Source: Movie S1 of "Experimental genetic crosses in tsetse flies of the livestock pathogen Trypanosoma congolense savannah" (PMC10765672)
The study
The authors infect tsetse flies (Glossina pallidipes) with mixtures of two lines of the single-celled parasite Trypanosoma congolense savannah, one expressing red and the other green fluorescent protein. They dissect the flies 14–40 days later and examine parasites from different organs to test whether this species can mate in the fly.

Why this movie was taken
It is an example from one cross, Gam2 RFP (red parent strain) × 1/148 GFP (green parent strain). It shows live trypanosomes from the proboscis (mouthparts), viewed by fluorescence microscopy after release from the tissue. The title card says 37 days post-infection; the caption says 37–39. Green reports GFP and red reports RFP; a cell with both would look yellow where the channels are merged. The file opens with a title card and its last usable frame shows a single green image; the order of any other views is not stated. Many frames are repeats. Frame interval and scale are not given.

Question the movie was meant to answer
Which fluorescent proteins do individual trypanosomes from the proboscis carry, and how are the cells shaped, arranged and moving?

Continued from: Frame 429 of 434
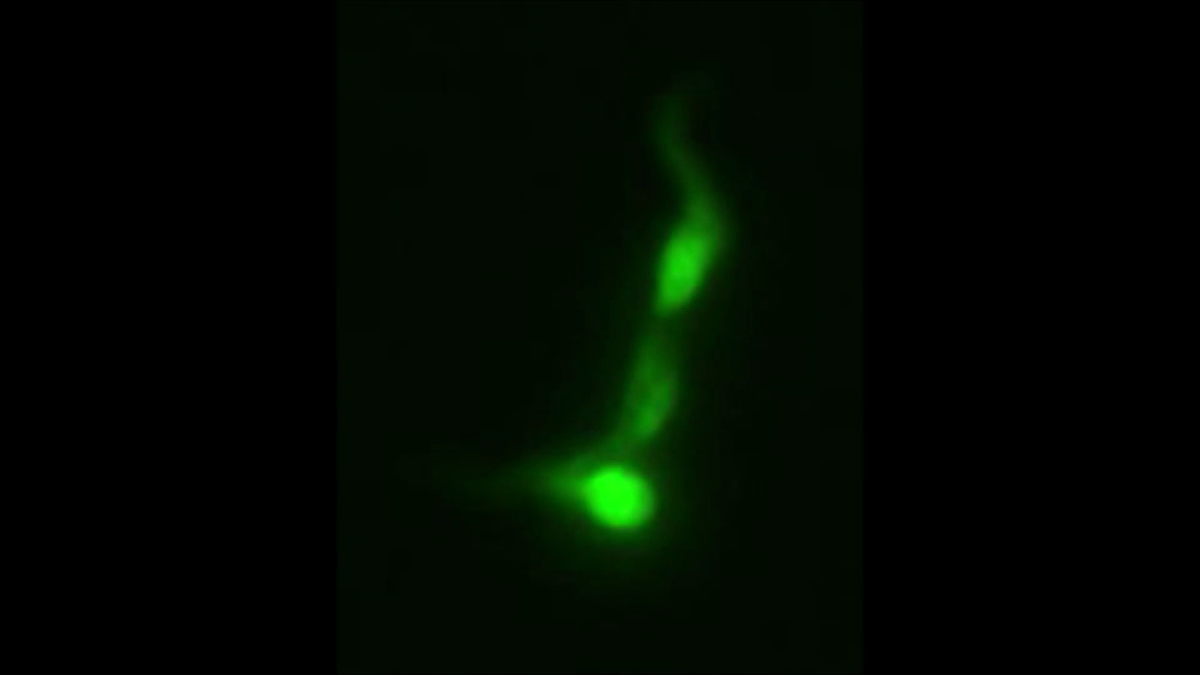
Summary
*T. congolense* savannah is known to multiply in the tsetse midgut, then colonise the proboscis, where attached epimastigotes divide and produce infective metacyclics. With both parent lines present, mating could bring GFP and RFP into one cell. Intervals are unstated, so times are frame numbers.

By frame 91, after the title card, a small living group appears, with a slender upper trypanosome joined at its tapered tip to the bodies below. Through frames 91–251 the cells flex and pivot without swimming away, probably because their flagella pull against each other or part of the group sticks to the glass. By frame 305 the lowest cell swings out, making three cells the best reading, and by frame 359 it pauses while the middle cell whips into a blur. Fluorescence begins at frame 365, first in two colours, then RFP from 393 and GFP from 411, and shows both proteins in all three. The lowest cell swings from a curved to a round profile by frame 369, and from about frame 387 the group hardly moves. No fusion or completed division is visible.

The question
The movie answers this partly. It is clear about reporters: all three trypanosomes carry GFP and RFP, shown by the two-colour view (frames 365–392), then RFP (393–410) and GFP (from 411). Overlap of red and green parents is unlikely, because at frame 365 the lowest cell lies in full profile with both signals filling its own outline. Bleed-through is unlikely, because single-reporter cells in other movies of this cross show almost none. Shape and motion are fairly clear in frames 91–386: elongated, tapered cells, linked in a chain, beating vigorously but staying together. Cell stage and the nature of the joins remain unresolved. Co-expression favours hybrids, but recent fusion or cytoplasmic exchange could look alike; genotyping is needed.

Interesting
1. The upper and middle cells stay joined at their tips despite strong tugging (frames 91–359). They could be hybrid sisters finishing division, or cells stuck together. Moderate confidence in the join, low in its cause. Test: image until they separate, stain nuclei and kinetoplasts, and bleach GFP in one cell to see whether cytoplasm is still shared.

2. The lowest cell seems tethered near the middle cell's flagellar end (clearest by frame 359). This could be entanglement, flagellar contact like that of *T. brucei* gametes, or the end of an asymmetric division, which in *T. congolense* can leave a daughter tethered through its flagellum (PMC5957336). Low confidence in any of these: both cells already carry both reporters, and the tethered cell is not small as such daughters are. Test: label flagella, look for meiosis-specific proteins and measure DNA content.

3. The GFP-to-RFP balance differs between cells: the lowest has about a third more GFP than the upper for nearly equal RFP (frame 365). Expression, protein maturation or unequal cytoplasmic inheritance could differ. Moderate confidence in the difference, because it is present before the cell turns round in profile, so an end-on view does not explain it; low in its cause. Test: measure whole-cell ratios in three dimensions, then follow and genotype clones.

